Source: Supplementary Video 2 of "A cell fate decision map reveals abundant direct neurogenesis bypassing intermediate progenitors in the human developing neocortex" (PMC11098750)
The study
The authors film progenitor cells called basal radial glial (bRG) cells in slices of human fetal cortex and of cerebral organoids grown from human iPS cells. They then fix and stain the slices to identify the fate of the filmed cells.

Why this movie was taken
It is a live-imaging example of a bRG cell in an organoid, cited where the live/fixed matching method is described. The slice was infected with a GFP-coding retrovirus, so the bright cells in this single greyscale panel are GFP-expressing; GFP shows cell shape and position and does not report fate. No drug treatment is mentioned. According to the methods, slices are 300 µm thick and filmed on a spinning disk microscope with a 20x objective, and frames are maximum projections of 80–100 µm stacks. The printed clock runs from 03:45 to 21:15, most likely hours:minutes, which gives about 15 min between distinct frames. Scale bar 20 µm. The organoid's exact age and the orientation of the field are not stated.

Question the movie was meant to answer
How do the shape and position of a GFP-labelled bRG cell change over time, if at all, and does it divide?

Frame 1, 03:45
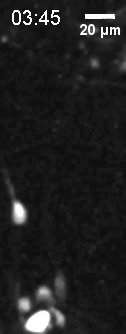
The tissue is a slice of human cerebral organoid, where progenitors and their progeny sit in a crowded, mostly unlabelled neuroepithelium. Basal radial glia are progenitors that have lost attachment to the ventricular surface but usually keep one or more long processes, often a basal one. In fetal cortex and organoids, these fibres are known to guide movement of the soma, including the rapid jump before cytokinesis called mitotic somal translocation. Each division can renew the progenitor or produce neurogenic daughters. The retrovirus integrates in cycling cells, so GFP marks them and their descendants; it reveals shape but not fate. The movie therefore asks whether a bRG cell moves, remodels its process or divides, before fixation and staining identify fate.

At 03:45, about five GFP-expressing cells form a loose group, and another sits roughly 60 µm away. This separate cell has a pear-shaped soma tapering into one thin process that points away from the group, a polarized shape compatible with a bRG cell or a migrating neuron. In the group, one very bright cell has a plump, ovoid soma, while a dimmer neighbour is spindle-shaped. The group may be a clone, but separate infections or overlap in the projection could also explain it. No division is evident yet.

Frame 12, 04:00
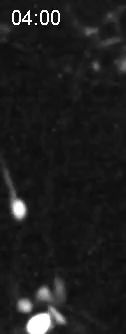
The separate cell draws its soma toward its process and makes it more compact. Its rear end advances about 2-3 µm in 15 min while the front moves only slightly, so the pear shape becomes a shorter ovoid. Several other labelled cells stay put or shift slightly the opposite way, so drift alone does not explain this. The process remains attached and is easier to see near the soma, either because cytoplasm has entered it or because more of it is now captured in the projection.

Actomyosin contraction at the rear, or motors pulling the nucleus along microtubules, could produce this change. It could be the beginning of rounding before mitosis or a small migratory step; the movement is still far short of a clear somal translocation, and the cell has not divided.

In the group, the thin cell beside the brightest soma straightens from a curved shape into a wedge. This probably reflects active remodelling or pressure from neighbours, though a change in its depth or tilt would look similar.

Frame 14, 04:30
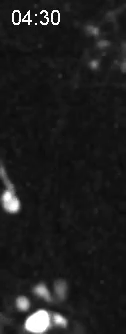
The separate cell changes from a single ovoid into two joined lobes in 30 min. A dimmer bulge first appears on one flank where the process meets the soma, then fills with GFP until it is nearly as bright as the larger lobe, which looks slightly less intense. That pattern suggests cytoplasm, perhaps with the nucleus, being pushed into a new swelling. An unequal cytokinesis or a second labelled cell sliding into overlap in the projection could look the same. The cell did not clearly round up beforehand and no gap separates the lobes, so division remains unproven. Its process persists, and the soma shifts a few micrometres toward it, more than the group moves.

In the group, the wedge-shaped cell retracts its pointed end and becomes shorter and brighter, while a domed neighbour draws out a tail toward the brightest cell. Both are probably reshaping actively, though depth changes could contribute. The brightest soma remains undivided.

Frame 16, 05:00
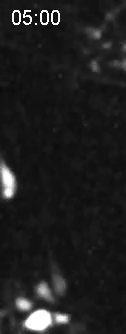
The separate cell makes a real forward step, moving its soma into its process and away from the group. The base of the process thickens first, with the rear advancing only about 3 µm. In the next 15 min the rear moves another 6-7 µm, and the two-lobed soma becomes a spindle with most of its GFP-filled volume in front and a small bright lobe trailing. In migrating neurons, a swelling ahead of the nucleus followed by a nuclear jump is typical of motor- and actomyosin-driven saltatory movement; bRG somal translocation could look similar. The lobes advance within one continuous outline, which weakens the cytokinesis reading at 04:30 but does not exclude it. The cell is also reaching the field edge, so its front may be cut off.

In the group, the dimmest cell changes from a blunt dome to a tapered soma with a faint process reaching roughly 10-15 µm away from the brightest cell. This is probably outgrowth, although tilt or better detection of an existing process could contribute. The brightest cell remains undivided.

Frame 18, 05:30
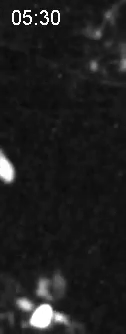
The separate cell completes its forward step by bringing up its rear. The small trailing lobe merges into the main soma within 15 min, leaving one smooth teardrop behind the process. Its rear advances roughly 6 µm, then about 5 µm, so the movement continues at nearly the pace it had reached by 05:00. This further weakens the reading of the lobes as daughter cells and fits a single cell squeezing its rear forward, probably by actomyosin contraction. GFP does not show the nucleus, and the front is increasingly cut off, so migration and bRG somal translocation remain indistinguishable.

In the group, the brightest cell reorients its long axis and shifts 2-3 µm toward its dimmer neighbours. It has not rounded or divided, so this is probably reshaping or pressure from neighbours. The small cell beside it tapers into a faint tail pointing away. The dimmest cell's thin process is no longer detected by 05:15, so the outgrowth proposed at 05:00 was either quickly retracted or only briefly detectable.

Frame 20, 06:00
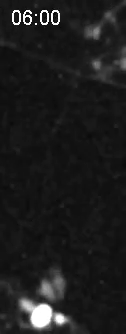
The separate cell makes its largest jump yet and leaves the field. Its rear, which had been advancing roughly 5-7 µm per frame, moves on the order of 20 µm away from the group by 05:45, leaving only a curved edge in view, and by 06:00 it is gone. The exact distance is uncertain because most of the cell is already outside the field. Loading of the front, steady advance and then a sudden leap fits actomyosin- or motor-driven somal movement. Mitotic somal translocation in bRG cells and saltatory neuronal migration can both look like this, and any division afterwards would be out of view.

In the group, the brightest cell loses its pointed corner and becomes nearly round. This could be early mitotic rounding, though GFP shows no chromosomes and no furrow is visible. The small cell beside it also compacts into a bright round body but keeps a faint tail. The neighbour on the opposite side lengthens toward the brightest cell until their outlines meet, which may be contact or only overlap in the projection.

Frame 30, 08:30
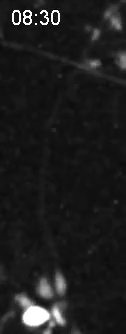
The brightest cell keeps remodelling without dividing. Its nearly round soma widens, becomes an oblique bean by 07:15 and ends as a lemon shape pointing toward the small cell beside it. Mitosis usually takes about an hour in such progenitors, so the rounding at 06:00 was probably a transient shape change rather than entry into mitosis.

The small cell changes fastest. It stretches from a compact ball into a spindle, puts out short branches by 07:45, then is mainly a slim body again by 08:30. Actin-driven extension and retraction probably underlie this, as in a cell exploring its surroundings.

The two dimmer cells overlap at 06:30 but lie side by side with a clear gap from 07:15. They were already distinct at 06:00, so this is rearrangement or a depth change, not division. A very long, faint fibre now appears to run from the slimmer one away from the group, resembling a bRG process. Parts were visible by 06:30, and the fibre crossing the distant end also brightens, so better detection is likelier than new growth.

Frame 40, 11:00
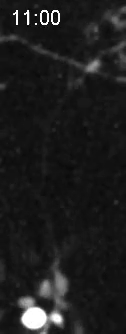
The slimmer of the two dimmer cells now looks more like a bRG cell, because from 09:00 the long fibre meets the tip of its soma. It is loading the start of that fibre: the base thickens into a broad taper by 10:15-10:30, then becomes shorter and more ragged by 11:00 as the soma widens. Cytoplasm probably flows in and partly back, perhaps with the nucleus shifting. A swelling also preceded the separate cell's jump, but this soma barely advances, so there is no translocation yet. At its rear, a faint extension now reaches the small bright cell. The dim patch there earlier seemed to be that cell's branch, so a new trailing process, contact or overlap are all possible.

The small cell compacts from a hooked spindle into a rounder body with a short point. The brightest cell gradually rounds again, perhaps preparing for mitosis, but its similar rounding at 06:00 reversed and no furrow is visible. Neither cell has visibly divided.

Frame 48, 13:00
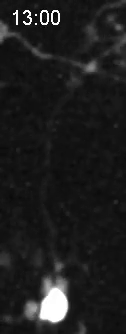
The brightest cell now makes the clearest somal jump since the separate cell left the field. It stays mostly in place while the small bright body closes against it. Their outlines merge at 12:00, but by 12:15-12:30 the small body stands apart again as an upright bar, so it was not simply absorbed. At 12:45 a GFP-filled arm runs from the bright soma through the bar's former place toward the two dimmer cells, and by 13:00 the soma has moved up that arm by much of its own diameter. The dimmer cells barely move, ruling out simple drift.

Arm first, soma second suggests motor- or actomyosin-driven movement of the nucleus and cytoplasm. The jump could be bRG mitotic somal translocation or migration; the soma is now pear-shaped, with no furrow. Its bright outline is also about one and a half times larger than at 12:30, so a second bright body joining it, or a move to a depth that is imaged better, may contribute. The small body is not separate after 12:30: it may have fused into view with the arm, be hidden by the glare, or be a swelling of this cell's own process.

A bead persists at the fibre's base from about 11:15. Because the bright arm points toward it, my assignment of the fibre to the slimmer dim cell is less certain.

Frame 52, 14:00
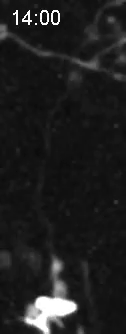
The brightest cell may be dividing, since its pear-shaped soma becomes two broad lobes within 15 min of the jump at 13:00, and the notch between them deepens by 13:30. Jump followed by splitting would fit bRG mitotic somal translocation and cytokinesis. However, by 13:15 the bright outline has about twice its 12:30 area, and the group's total GFP signal stays roughly a quarter higher. Division only shares out existing GFP, so another bright cell has probably come into view, or the cell has moved to a depth that is imaged better. The lobes also stay joined, and the notch is shallower by 14:00 as they spread sideways. Saturated GFP could hide a furrow, but a single cell reshaping, or the small body re-emerging from the merged outline, remains possible.

By 13:30 this cell or pair also extends a thick trailing arm that forks, and by 14:00 the arm is a narrower stalk with another short branch beside it. This may be process growth, or part of the newly visible bright material.

One dim cell is no longer distinct by 13:30, just as the bead at the fibre's base doubles its GFP signal. That cell may have shifted onto the fibre, or the bright soma may hide it. A neck now links the bead to the remaining dim cell, making the fibre likelier to belong to the dim cells than to the bright one.

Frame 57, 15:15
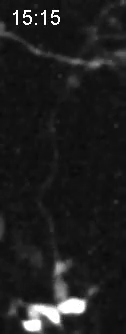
The bright mass now looks like two cells, which keeps division possible without establishing it. Its lobes first lose their notch, forming one long body by 14:45; by 15:15 a compact oval and a bent, tapered body meet only at a narrow waist. Daughters that stayed pressed together after dividing and are now moving apart would fit, but the new waist cannot be traced to the earlier notch. A second bright cell that entered the outline around 13:00, the small body re-emerging, or one cell pinching as it reshapes also remains possible.

The thick trailing arm parts from the main mass at 14:15 and condenses into a third bright body. A dimmer patch still lies between this body and the bent one, but it sits where a dim round neighbour has been, so it need not be a bridge. The third body could be the missing small cell, another cell or a swollen process. A faint tip beyond the oval may be its new process.

The bead at the fibre's base sprouts a side branch at 14:30, which persists but shortens. The dim soma below elongates while its neck to the bead stays. One bRG-like cell reshaping around its fibre is plausible, but a bead with its own branch could also be a small separate cell on the fibre, perhaps the dim cell lost from view at 13:30. There is no clear translocation.

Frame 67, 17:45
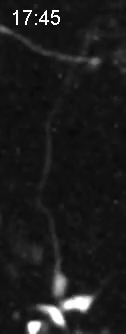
The bead leaves the fibre, and the dim cell below it now has clear bRG-like polarity. Between 15:15 and 15:30 the bead at the fibre's base loses about three quarters of its GFP signal, while a dome-shaped body of similar brightness range appears roughly 10 µm to the side its branch had pointed to. By 15:45 a forked body lies farther along beside the oval bright cell; it is a spindle at 16:00 and fades by 16:30-16:45. The simplest reading is a small separate cell, probably a migrating neuron or progenitor, that sat on the fibre and crawled off it, then changed depth. The steps are 15 min apart, so its path is inferred. The dim soma now tapers smoothly into the long fibre, which strongly supports the fibre belonging to this cell. The soma becomes compact but barely advances, so it shows no translocation or division.

The bright mass resolves into separate cells. The oval and bent bright cells still touch at 15:45, but a gap begins about 16:30 and is clear by 17:00-17:15. This rules out one cell merely pinching in the middle. They could be daughters parting after a division around 13:15-13:30, but a previously hidden cell emerging remains possible. The third bright body also becomes clearly separate. The oval extends a thin process about 25 µm long away from the group at 15:30; it is then hidden or withdrawn, and a thin, faint process is seen again by 17:45 as the soma becomes angular.

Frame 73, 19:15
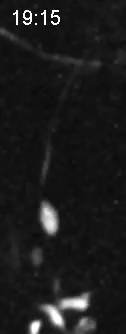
The bRG-like cell translocates its soma up its own fibre, in a jump typical of mitotic somal translocation. It stays nearly still until 18:45 with a small swelling at the fibre's base, then by 19:00 brightens and edges forward about 5 µm as the swelling merges into it. Within the next 15 min it leaps about 38 µm, or two soma lengths, reaching roughly where the fibre had been bent, while its old site empties. The fibre persists ahead as a guide.

Actomyosin contraction probably drives the leap: mitotic somal translocation is reported to depend on non-muscle myosin II and ROCK (PMC6710321), though nothing here shows where the force acts. The neighbours barely move, so this is not drift. The soma is now a bright ellipse, both longer and wider than at rest, with about one and a half times its 18:45 projected area. Cytoplasm entering from the fibre or swelling before mitosis could explain this, and a change in depth may contribute. It is neither round nor furrowed, so a migratory jump remains possible. A faint streak at the old site may be a trailing process or a previously hidden dim cell.

The bright oval's thin process is no longer clear by 19:15, so its outgrowth at 17:45 did not visibly last. A dim cell also appears beside it from about 18:00, probably moving in or changing depth.

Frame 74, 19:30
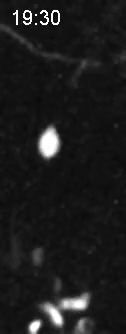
The bRG-like cell keeps translocating, so the leap at 19:15 was only part of a longer run. Its soma travels about 51 µm, a little more than two further soma lengths, along the fibre's course in 15 min, while the group barely shifts. It is now wider, brighter and less elongated, with about twice the projected area it had at rest, a short point in front and a slight tip behind. Long, fast travel followed by swelling and partial rounding makes mitotic somal translocation more likely, and the cell may be entering mitosis. It is not yet spherical and has no furrow, so saltatory migration remains possible.

Most of the fibre ahead is no longer detected; only a short segment near the crossing fibre remains. In dividing human radial glia, including those in organoids, the basal fibre thins during M-phase until it is almost undetectable, as cytoplasm streams into the soma, without retracting (PMC5290330). The same process probably explains the fading fibre and the larger soma here, although partial retraction cannot be excluded. The faint streak near the old site stays put, with no visible link to the moving soma, which favours a separate dim cell over a trailing process.

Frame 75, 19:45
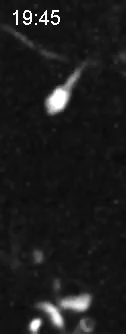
The bRG-like cell keeps translocating but slows, moving its soma about one and a half soma lengths in 15 min, compared with just over two in the previous interval. The group stays in place. The soma turns as it advances, aligning with an oblique process that leads to the crossing fibre. This process includes the short segment left at 19:30, so the fibre had probably become too thin or dim to detect rather than breaking or retracting, and it still guides the soma.

The process is now thicker and brighter near the soma, suggesting that GFP-filled cytoplasm is being pushed forward by contraction at the blunt rear. Rounding has not progressed: the cell is still tapered, with no furrow. Mitotic somal translocation remains likely, but migration is not excluded.

In the group, the bent cell extends its curved tip slightly and its neighbour broadens at one end, probably through cortical remodelling. Neither divides.

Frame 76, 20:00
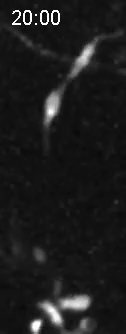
The bRG-like cell has probably divided. Its single bright soma is replaced within 15 min by two spindle-shaped bodies joined by a thin bridge. The two carry nearly equal GFP signal and together hold most of what the soma and its process had at 19:45, as expected if daughters share one cell's cytoplasm. Both are dimmer than the parent soma. One stays near that site, shifted slightly backward, and has a new trailing process. The other lies about 39 µm, or two soma lengths, ahead, in line with the old process, and has a leading process extending past the crossing fibre.

If so, the long run was mitotic somal translocation, and the swollen soma at 19:30-19:45 was probably already in mitosis. No furrow or chromosomes were seen. In two other bRG divisions filmed for this study, the daughters first appear touching, so separation and elongation this large in one interval are unusual. One migrating cell pushing cytoplasm, perhaps its nucleus, into a swelling ahead could look similar; lasting separation would favour division.

In the group, the bent cell withdraws its curved tip, reversing the small extension at 19:45.

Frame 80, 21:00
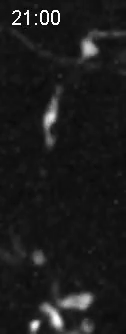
The bRG-like cell's division is now much better supported, because its two bodies move apart and lose their connection. Their centres go from about 39 to 52 µm apart: the leading one advances a few micrometres until 20:30, and the other backs away by about 6 µm. The bridge thins by 20:15, becomes beaded by 20:30, fades by 20:45 and is no longer detected by 21:00, while each body keeps its own GFP-filled soma. This weakens the idea of one cell pushing cytoplasm into a swelling. It fits daughters withdrawing the cytoplasm between them, perhaps with abscission, although a very thin link could go undetected.

The daughters differ in shape. The leading one stops advancing and shortens from a spindle into a compact, angular soma. It keeps the old leading process, which thickens and brightens, so it probably inherited the parental fibre; such re-thickening in one daughter is known after radial glial cytokinesis (PMC5290330). The other daughter extends its trailing process to about twice its earlier length by 20:15, then the far part fades to faint beads, leaving a swollen stub near the soma: probably rapid outgrowth followed by retraction or thinning. Unequal process inheritance does not by itself reveal fate, which needs the later staining. The group only reshapes slightly.

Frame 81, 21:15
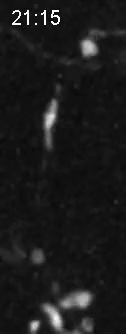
The two daughters of the bRG-like cell stay apart with no detectable bridge, so division remains the best reading as the movie ends. The leading daughter rounds further in place, and its leading process becomes thinner and patchier near the soma. The thickening seen at 21:00 was therefore temporary; cytoplasm has probably flowed back into the soma, though the crossing fibre dims too, so detection may contribute. The other daughter smooths its swollen trailing stub into a slim, slightly longer process, with a faint line continuing behind it. This suggests that the trailing process had thinned rather than fully retracted. Its forward tip dims and breaks up, consistent with continued withdrawal from its sister.

In the group, the elongated bright cell pulls in its narrow end and gathers more of its volume at the other, becoming club-shaped. The faint streak that touched this end now stands apart, so it may have been a retracting process or a separate cell. No new division is visible, and GFP leaves the daughters' fates open.

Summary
BRG cells are progenitors that move their soma along a long process, and many divide after a rapid jump that depends on myosin II (PMC6710321). GFP shows these shapes in a few cells of an organoid slice. A separate cell loaded cytoplasm into its process from 04:30, advanced stepwise and left the field by 06:00. The group's brightest cell rounded and relaxed, jumped at 12:45-13:00 and became two-lobed by 13:15-13:30, and the mass resolved into separate cells by 17:00-17:45. Its bright area about doubled between 12:30 and 13:15, so another bright cell may have come into view; a division there is possible but not established.

The clearest sequence belongs to a dimmer cell whose link to a long fibre became convincing by 15:45, after a bead on the fibre's base, probably a separate cell, left it by 15:30. It stayed nearly still until 18:45, then ran along the fibre's course, reaching about 93 µm from its resting place by 19:30. At 20:00 two bridged bodies with similar GFP content replaced it. The bridge was no longer detected by 21:00, and at 21:15 they remained apart, one compact and one spindle-shaped.

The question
The movie answers the question clearly for movement and shape, and probably for division. The bRG-like cell holds a slim soma on a long fibre (15:45-18:45), then translocates, swells and partly rounds while its fibre fades (19:00-19:45), most visibly at 19:30. Two bodies appear at 20:00, together holding most of the parent's GFP in nearly equal shares, move from 39 to 52 µm apart, lose their bridge by 21:00 and stay separate at 21:15. Division after mitotic somal translocation is therefore the best reading. Chromosomes and a furrow were not seen, and 15 min sampling missed the split itself. A second cell hidden in the projection is therefore not fully excluded. bRG identity rests on shape and behaviour, and the daughters' fates remain unknown.

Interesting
1. The daughters lie about 39 µm apart within 15 min of the presumed division, whereas in two other bRG divisions of this study they first appear touching. The leading one may continue translocating along the old fibre. I am fairly sure of the separation, less of its cause. Filming a chromatin and a membrane marker every 1-2 min, with or without myosin II inhibition, would test this.

2. The leading daughter keeps the old process, which re-thickens, while its sister makes a trailing process that extends and thins. One daughter keeping the fibre is known for human radial glia (PMC5290330). Unequal inheritance could bias later movement or fate. I am fairly confident of the asymmetry but have no fate evidence; it could be tested by staining many filmed pairs for SOX2, EOMES and NEUN and comparing fate with inheritance.

3. Swellings formed ahead of the soma before the separate cell's steps and, smaller, before the bRG-like cell's run. In the first they could hold the centrosome and motors preparing to pull the nucleus, as in migrating neurons. In the second this is less likely, because mitotic somal translocation is reported to be independent of centrosome movement (PMC6710321). This is speculative; imaging centrosome and nuclear markers, then perturbing dynein or myosin II, would test whether the two cells move by different mechanisms.

